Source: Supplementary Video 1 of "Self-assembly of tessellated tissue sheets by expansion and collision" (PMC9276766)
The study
The authors grow flat, single-layer epithelial tissues from silicone stencils on collagen-coated dishes, remove the stencils, and film what happens when neighbouring tissues are free to grow out and meet.

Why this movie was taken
It is the basic test of how starting shape and size matter. All tissues are wild-type MDCK-2 dog kidney epithelial cells, untreated. Four pairs are shown side by side, left to right: two equal rectangles; two equal circles; a large and a small circle; a circle and a rectangle. The two tissues of each pair were labelled with different membrane dyes. Green and magenta are computer-segmented from the dye channels and overlaid on phase contrast, so colour marks which tissue an area was assigned to, not a protein or activity. Images were taken every 20 min with a 4x objective; the printed clock runs from 0 to 3600 min (60 h). Scale bar 1000 µm. The circles look oval in the frames, so the picture may be stretched vertically.

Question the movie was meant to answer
How do the shapes of the tissues and any border between them depend on the starting shapes and sizes?

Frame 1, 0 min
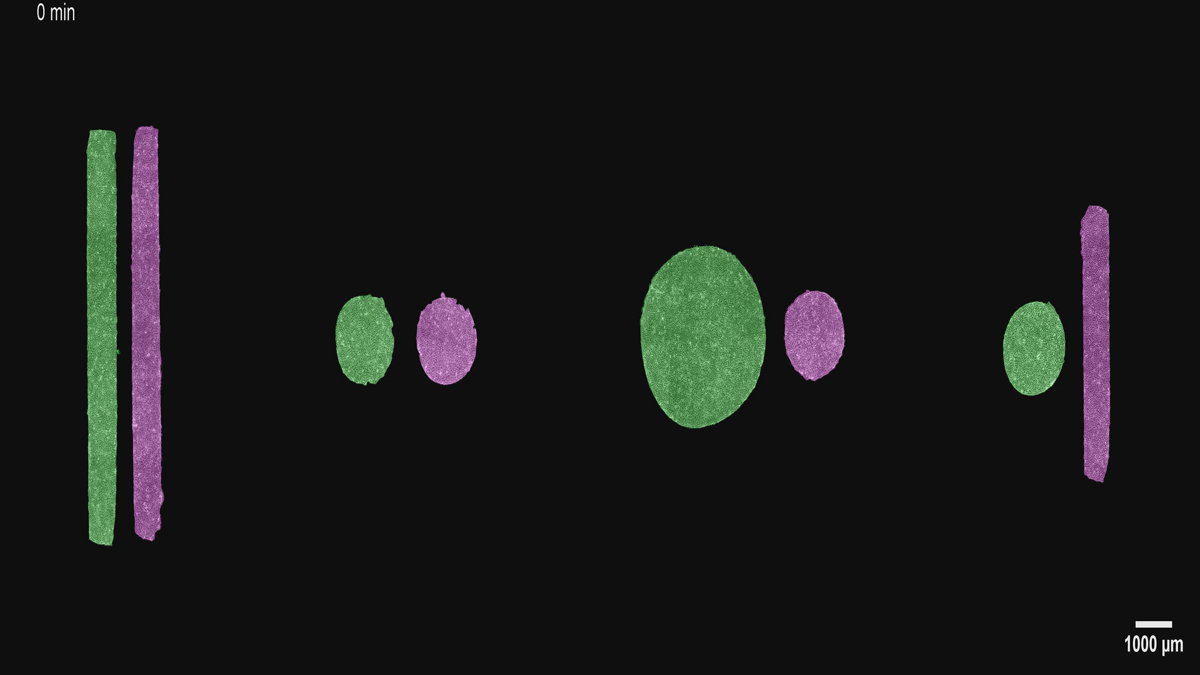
Each tissue is a sheet of MDCK-2 kidney cells, joined to one another by E-cadherin junctions and gripping the collagen through integrin adhesions. While the stencil was in place, its wall confined the cells. In other studies of MDCK sheets, removing such a barrier lets edge cells extend lamellipodia and crawl outward, pulling on followers that also crawl, while division supplies new cells. Contact with another sheet normally halts forward protrusion there, through contact inhibition of locomotion, and the cells can form junctions across the seam.

Because all the cells are the same untreated type, the experiment isolates geometry. Equal pairs present matched opposing fronts; the large-small circles (about 3.5 and 1.7 mm across) and the circle-rectangle pair (a 1.7 mm circle facing a strip less than 1 mm wide) test whether unequal size, width or curvature displaces or bends the border.

At 0 min the tissues have not yet visibly expanded: they keep their moulded outlines, with mostly smooth edges and only small irregularities, probably left by the stencil cut or its removal. Each looks continuous, without obvious holes. Bare substrate still separates every pair, so no border exists. The gap at the closest point is narrowest between the rectangles, about 0.3-0.4 mm, near 0.5 mm in the two mismatched pairs and widest between the equal circles, about 0.6 mm, so the rectangles should meet first. Individual cells, protrusions and junctions cannot be resolved at this magnification, and the segmentation reports tissue identity only, so local density and forces remain unknown.

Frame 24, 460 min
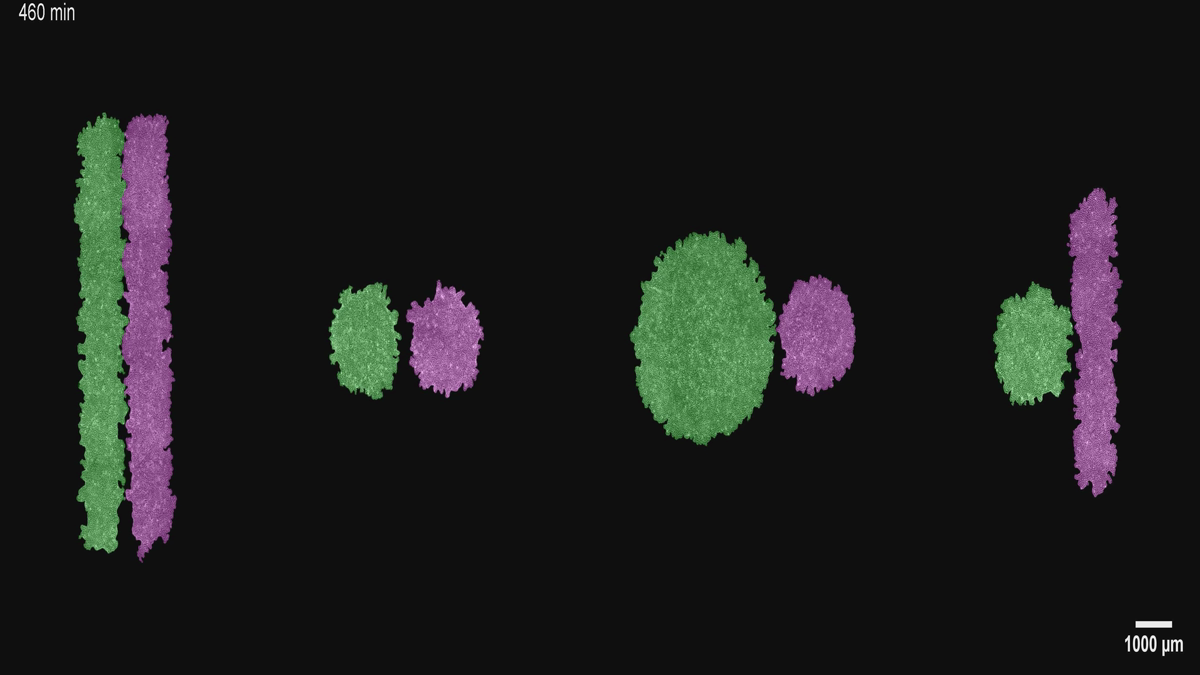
Released from confinement, the MDCK sheets are now migrating outward on every free side, and the first tissue borders are forming. Advance is slight for the first 80 min or so, probably while edge cells polarize and build lamellipodia; in other MDCK sheets, edge cells show no clear lamellipodia for the first 30-45 min after release (PMC6110746). It then becomes sustained. The smooth fronts break into finger-like bulges, likely led by leader cells pulling followers through E-cadherin junctions, although those cells are unresolved here.

Edges move out by roughly 150-300 µm in both large and small tissues. Having more edge per area, the small circles and narrow rectangles gain about 50-70% in area and the large circle only about 30%. A 16 h doubling time, as used to model other MDCK sheets (PMC7498264), would add some 40% more cells by now, so the small tissues probably thin out while the large one need not.

The rectangles, with the narrowest gap, first touch around 240 min where two fingers face each other, and contacts then multiply along a patchy seam with bare pockets between. The large and small circles have just touched at a single finger, at about 440 min, and the circle and rectangle are all but touching. The equal circles remain apart, consistent with their wider starting gap. Neither tissue visibly displaces its neighbour yet.

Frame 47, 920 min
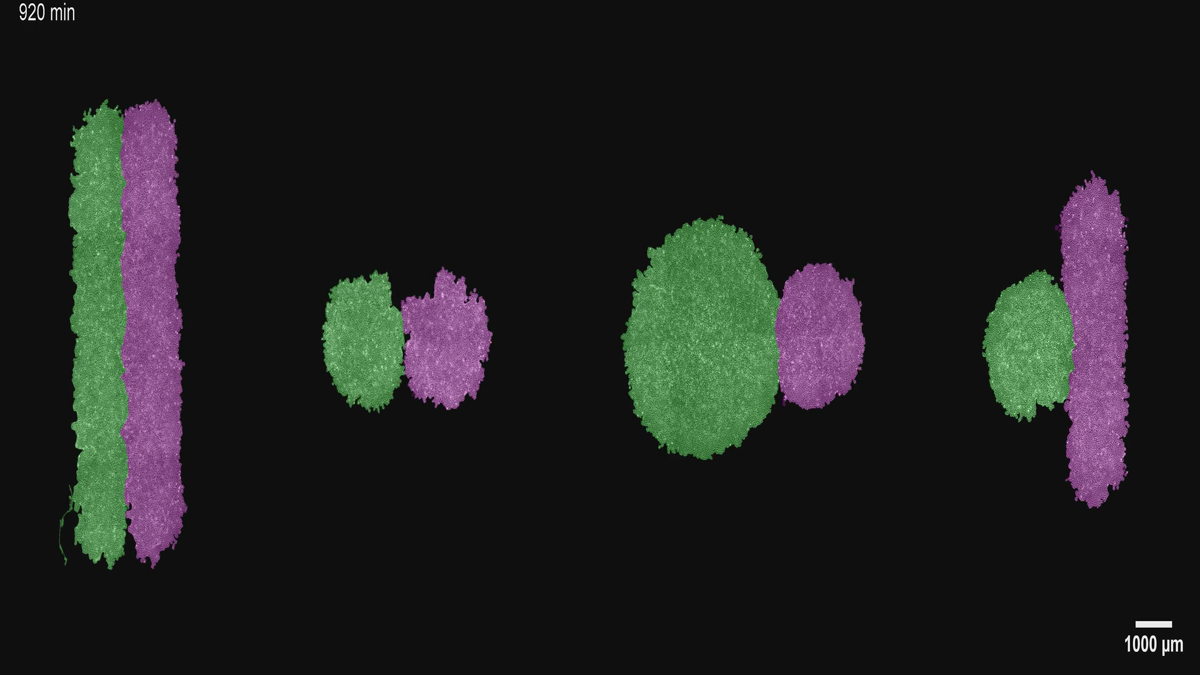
The MDCK sheets are now turning first contacts into continuous borders, while free edges keep migrating. Once opposing fronts meet, forward crawling stops there, as expected from contact inhibition of locomotion: outer edges gain roughly 150-300 µm, but established seams barely shift. The rectangles close nearly all their remaining pockets by about 740 min, leaving a gently wavy seam that probably preserves, in part, where opposing fingers met.

Curved pairs instead zip up from the first contact as neighbouring arcs converge. The large-small border lengthens into a nearly straight line. The circle indents the rectangle's border because the rectangle's free flanks advance past the halted contact zone, so this need not mean pushing. The equal circles, last to meet, first touch at around 640-700 min, where a bulge on each circle reaches across the gap, and join at several more points; small bare pockets still interrupt their seam.

Many free fronts look smoother, probably as followers fill the spaces between fingers, although the equal circles keep deep notches. Division probably now adds cells, but is unresolved. Neither size nor curvature clearly displaces a border yet.

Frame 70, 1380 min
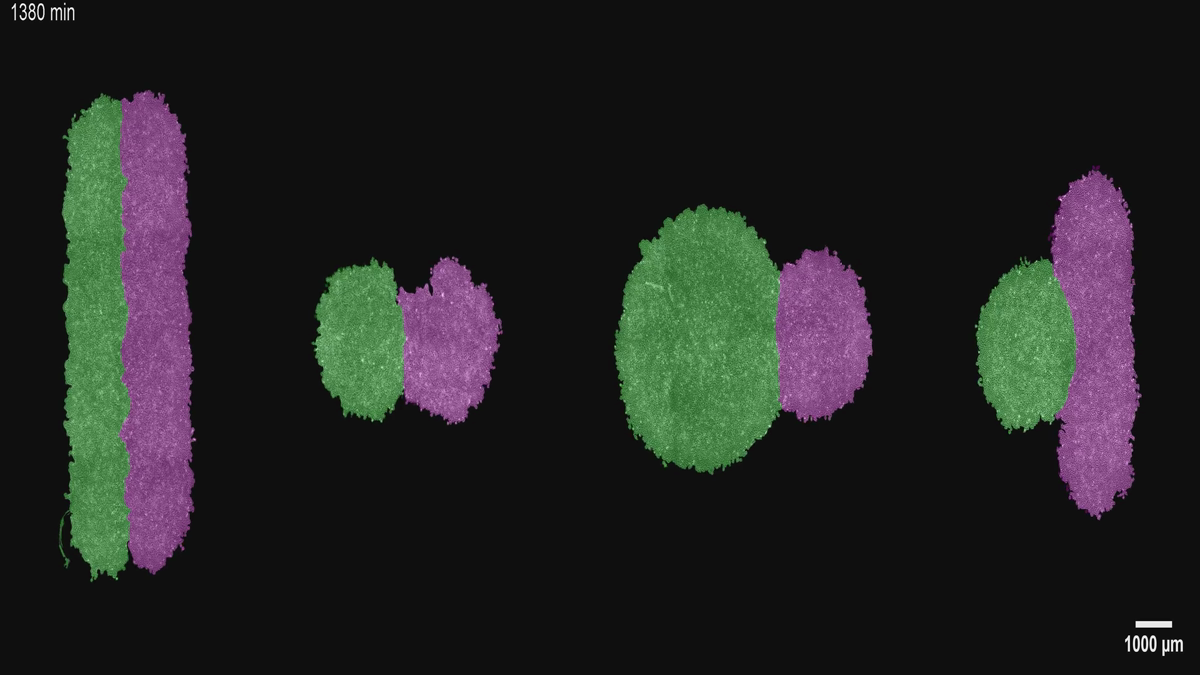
The MDCK sheets are now lengthening their borders at the ends, and the seams between matched tissues hold their average position. Free edges advance another 200-270 µm in small and large tissues alike, so migration looks like a property of the edge cells rather than of tissue size. Where two free fronts converge beside a seam, cells meet and halt in turn, so the contact corner outpaces either front.

The equal circles turn a narrow contact into a long, nearly straight border, and the large-small border also lengthens without a clear shift toward the small tissue. In the circle-rectangle pair, the rectangle's flanks advance around the circle and deepen the curve, but the circle also begins to press in: the middle of that border moves about 40 µm into the rectangle, and up to about 85 µm in places. Wrapping and displacement therefore act together. The circle is twice as wide as the strip it faces, so its inner cells are farther from a free edge and may become denser and push harder.

The rectangles' seam stays in place on average but its waves grow by about a third, so cells on the two sides still shove the border locally back and forth, and tension does not smooth it. Balanced averages in the equal pairs probably mean similar density and pressure, which are not measured here. The circle beside the rectangle gradually fills its notch; the equal circle's deep notch remains. Division probably helps supply the added area.

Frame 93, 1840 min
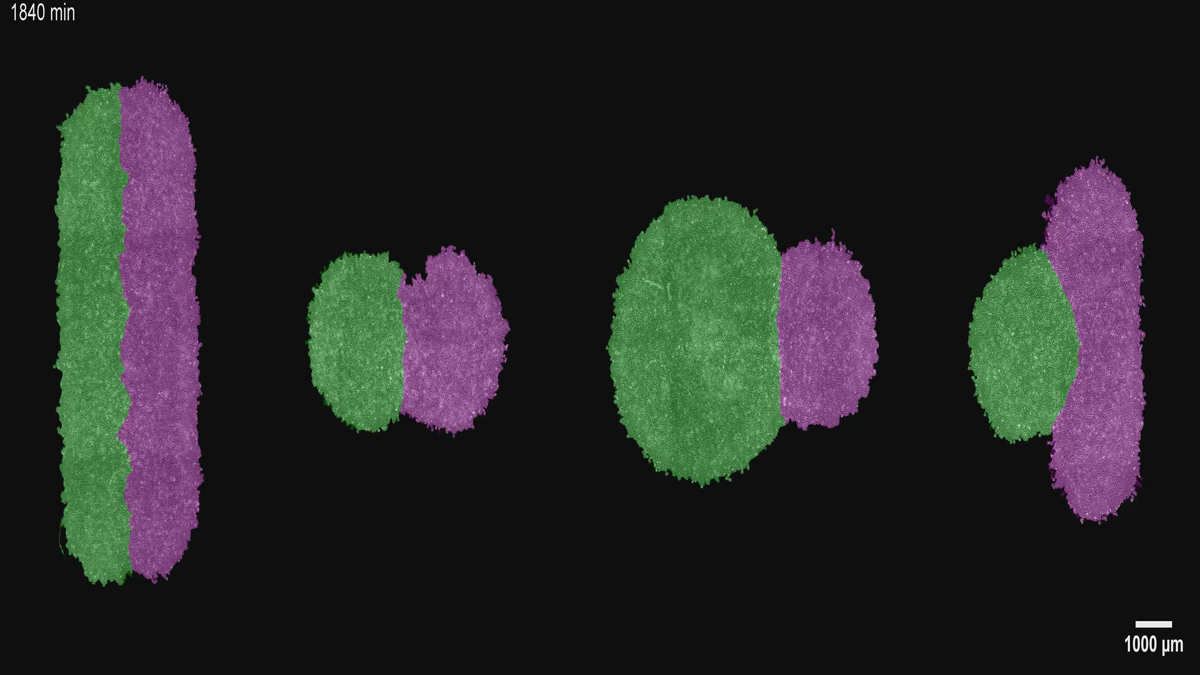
The MDCK sheets have settled into steady outward migration, with a similar edge speed in all pairs. Most free fronts gain another 150-230 µm, roughly 20-30 µm per hour, with no obvious pause. The seams of the two matched pairs keep their average position, but both borders between mismatched tissues now drift toward the narrower tissue, slowly compared with the free edges.

The circle-rectangle border still grows at its ends as the rectangle's flanks advance around the circle, and its middle moves about 50-60 µm into the rectangle, with the deepest part shifting by around 100 µm. The large-small border moves about 35 µm toward the small circle, and its ends may be starting to curl around it. Equal pairs that stay put argue against drift of the dish. A companion movie from the same study shows a border travelling from a 1 mm wide MDCK tissue toward a 0.5 mm one, so the wider tissue probably displaces the narrower because more of its cells are trapped inland and crowd as they divide.

The rectangles' seam becomes still more jagged rather than relaxing. Cells on either side probably keep pushing locally, in balance overall.

The equal circle's deep notch is now becoming shallower and more open, probably as cells from its sides converge. Patchy phase texture inside the large circle may reflect local crowding, with division outpacing outward flow, but density is not measured.

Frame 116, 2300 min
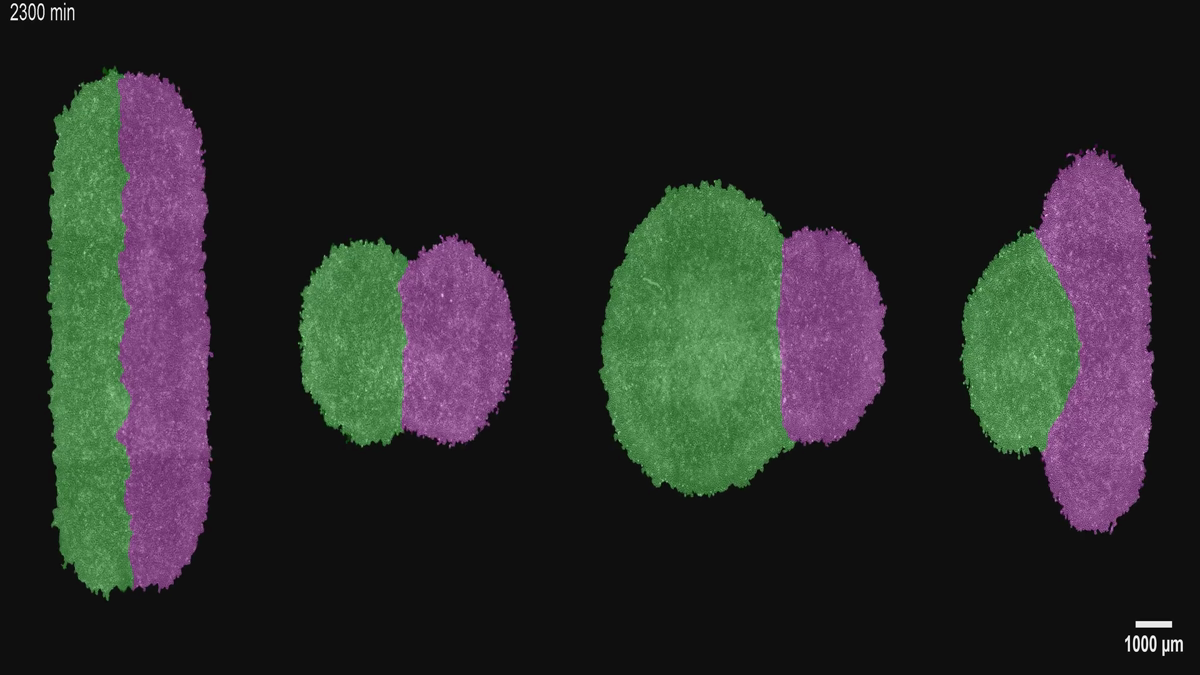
The MDCK sheets keep migrating outward at about 30 µm per hour on free sides, in small and large tissues alike, while their established seams are slowing down. In the equal circles, cells progressively fill the deep notch beside the seam and close it to a shallow dip by 2300 min. The border now kinks there toward the formerly notched tissue, probably because that front lagged and its neighbour took the open space first. Local arrival times, then, can shape a border as well as starting geometry.

The large circle now begins to curl around the small one, most clearly at one end, and its mid-seam creeps another 20 µm or so toward the small circle. The rectangle's flanks likewise reach farther around its circle, while the circle pushes the middle of that border some 30 µm farther into the rectangle, about half the previous rate. Wrapping thus sets most of the curve, and a smaller displacement of the narrower tissue adds to it. The rectangles' waves have nearly stopped growing.

The large circle's centre looks brighter and more uniform in phase, perhaps from crowding far from the free edge, but density is not measured. If inner cells are crowding, they should also become less mobile, which would fit the slowing of all the seams.

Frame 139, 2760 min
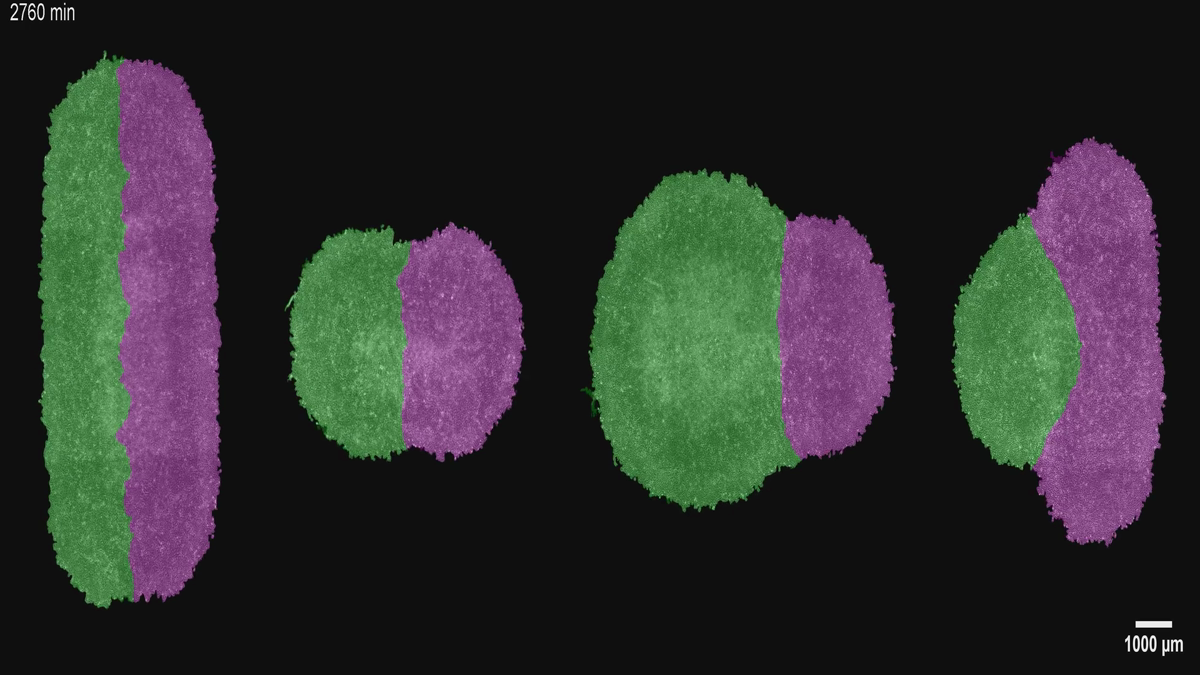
The MDCK sheets keep migrating outward at about 30-40 µm per hour on every free side, again regardless of tissue size, while established seams come almost to rest. The middle of the large-small border no longer shifts measurably, the circle's advance into the rectangle falls to about 10 µm, and the rectangles' waves keep their shape instead of growing. The large circle's border now curls toward the small circle at both ends, and the rectangle continues to wrap its circle as the contact corners move outward. New border is laid down where free fronts meet, so each border's ends record relative arrival.

Brighter phase texture now spreads along the rectangles' seam and straddles the middle of the equal circles' seam; in the large circle it extends toward the border. Image tiling adds some straight edges to it, but the brightening itself is new. It probably marks crowding where cells have no free edge nearby, as if each pair shared one interior, and cells that jam there would also stop moving the seam. Density is not measured, and changed cell height could look similar.

In the equal circles, the partner of the formerly notched tissue now has its own small, sharp cleft a little way from the seam. A lobe of its front advances past slower neighbours, so free fronts still break up locally while the seams are quiet.

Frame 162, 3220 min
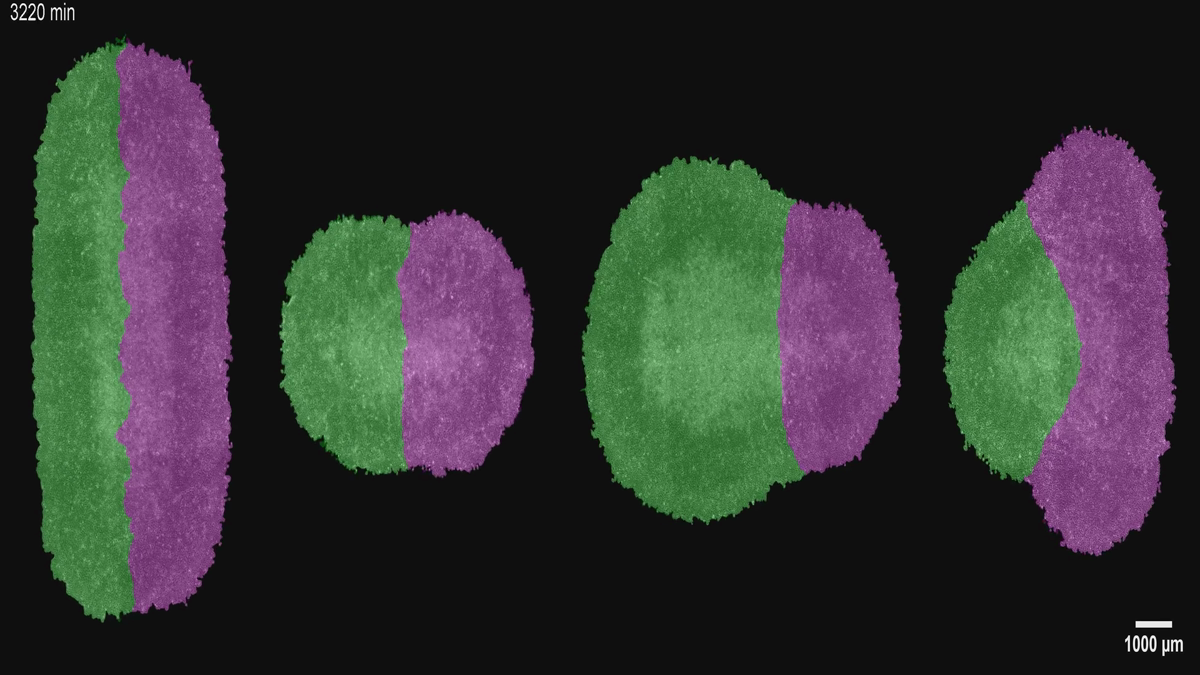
The MDCK sheets are separating into a textured interior and a more uniform migrating rim while edges keep crawling outward at about 30-40 µm per hour. The large circle's brighter phase zone is now a distinct core reaching toward the border, with a rim roughly 1.5 mm wide on its free side. A similar core has strengthened in the circle beside the rectangle, lying off-centre toward the seam, and the equal circles' bright zone still spans theirs. Probably cells far from any free edge crowd, slow and perhaps grow taller, whereas edge cells stay spread by traction; neither density nor height is measured.

Despite these cores, the established seams stay put and the rectangles' waves persist, so any crowding pressure is not visibly displacing a neighbour. The equal circles' cleft shrinks steadily and is almost gone, leaving the older border kink behind. The rectangle's contact corners move farther around its circle, and the large circle's border curls slightly more at its ends.

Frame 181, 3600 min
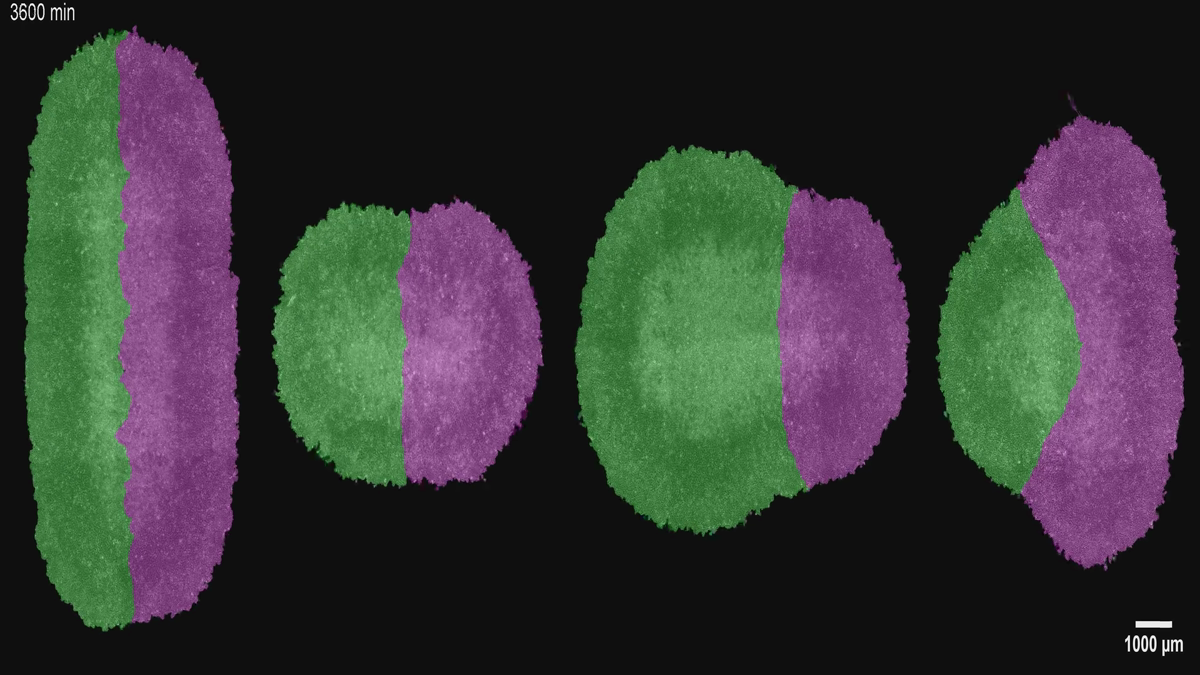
The MDCK sheets end the movie still migrating at about 25-40 µm per hour on free edges, with no sign of slowing at 60 h. Large and small tissues remain alike, while established seams stay fixed to within a few micrometres. The rectangle's contact corners wrap farther around its circle, whose deepest point of contact hardly moves, and the large circle's border curls slightly more at both ends. Border shape is therefore mostly a record of where and when fronts met, modified by the earlier displacement of the narrower tissue in each mismatched pair and then frozen in. The rectangles' waves, deepened by local pushing after contact, and the equal circles' kink survive in the same way.

The large circle's bright phase core now appears to continue across the seam into the small circle, as it does in the equal circles, and the circle's core continues faintly into the rectangle. This supports a shared interior, probably crowded and slow, behind a spread, migrating rim. Stationary borders show no net displacement, not absence of pressure: density was not measured, and both sides could now push equally or be too jammed to move.

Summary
Each MDCK-2 sheet expands as a cohesive crawling monolayer. In other studies, edge cells pull on substrate and followers, followers crawl too, and division supplies cells. Here, slight advance in the first 80 min or so gives way to fingered outgrowth by 460 min. The rectangles touch first, around 240 min; the equal circles touch last, around 640-700 min. Where fronts meet, forward advance stops, consistent with contact inhibition of locomotion, while free edges continue, and borders lengthen where converging fronts meet at their ends. Outer edges travel about 1.7-2.1 mm in 60 h, roughly 30 µm per hour, in large and small tissues alike, as in other MDCK sheets (PMC7498264). Small circles thus gain about six- to sevenfold in area and the large one nearly fourfold. Seams keep shifting until about 2300 min and then nearly freeze: equal pairs hold their average position while the rectangles' waves deepen, and mismatched pairs move toward the narrower tissue. Meanwhile the rectangle and the large circle increasingly wrap their partners. From about 1840-2300 min, first in the large circle, brighter interiors develop behind more uniform rims, probably crowded and slower. Cells, junctions, density and forces were not resolved or measured.

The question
Partly answered. Starting outlines and gaps determine where and when fronts meet, and borders form near the midpoints of the gaps. Equal rectangles form a straight but wavy border, equal circles a nearly straight one with a kink from a lagging front (2300-3600 min). The large circle's border is nearly straight at first and curls around the small circle at its ends (2760, 3600 min); the rectangle's border bends strongly around its circle (1840-3600 min). Relative size also matters: between 920 and 2300 min the middle of the border moves about 130 µm from the circle into the narrower rectangle and about 50 µm from the large circle toward the small one, against less than 10 µm in the equal pairs. Outer corners round as edges advance by similar distances. One pair per geometry, with no density or force data, cannot establish a general size effect or separate width from density.

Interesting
1. Bright phase cores span the seams (2760, 3600 min), strikingly so in the large-small pair by the end. Joined tissues may behave mechanically as one colony with a crowded interior. The cores strengthen as the seams freeze, as expected if inner cells jam. A higher-magnification companion movie of colliding circles shows small, packed cells inland and larger cells at the edge. In other work only initially large MDCK tissues developed a dense, nearly quiescent core within 46 h (PMC7498264), so joining may make small tissues act like large ones. The pattern is clear; crowding is only probable, since cell height could look similar. Test with nuclear counts, division reporters and confocal height, comparing joined with isolated small circles.

2. The rectangles' seam waves nearly double in depth between 920 and 2300 min, then persist to 3600 min. Cells probably mix little and push the border locally, more strongly than border tension can straighten it, until they slow. Growth and freezing are certain, mechanism is not. Test by tracking cells, imaging E-cadherin and actomyosin, and laser-cutting the seam.

3. The circle displaces the rectangle as well as being wrapped by it, mostly before 2300 min. The shift is well above measurement noise, and a companion movie shows a similar one, about 165 µm, from a 1 mm tissue into a 0.5 mm one. The cause is probably higher density or pressure in the wider tissue. Test with replicates, matched and mismatched densities, cell velocity maps and traction microscopy.

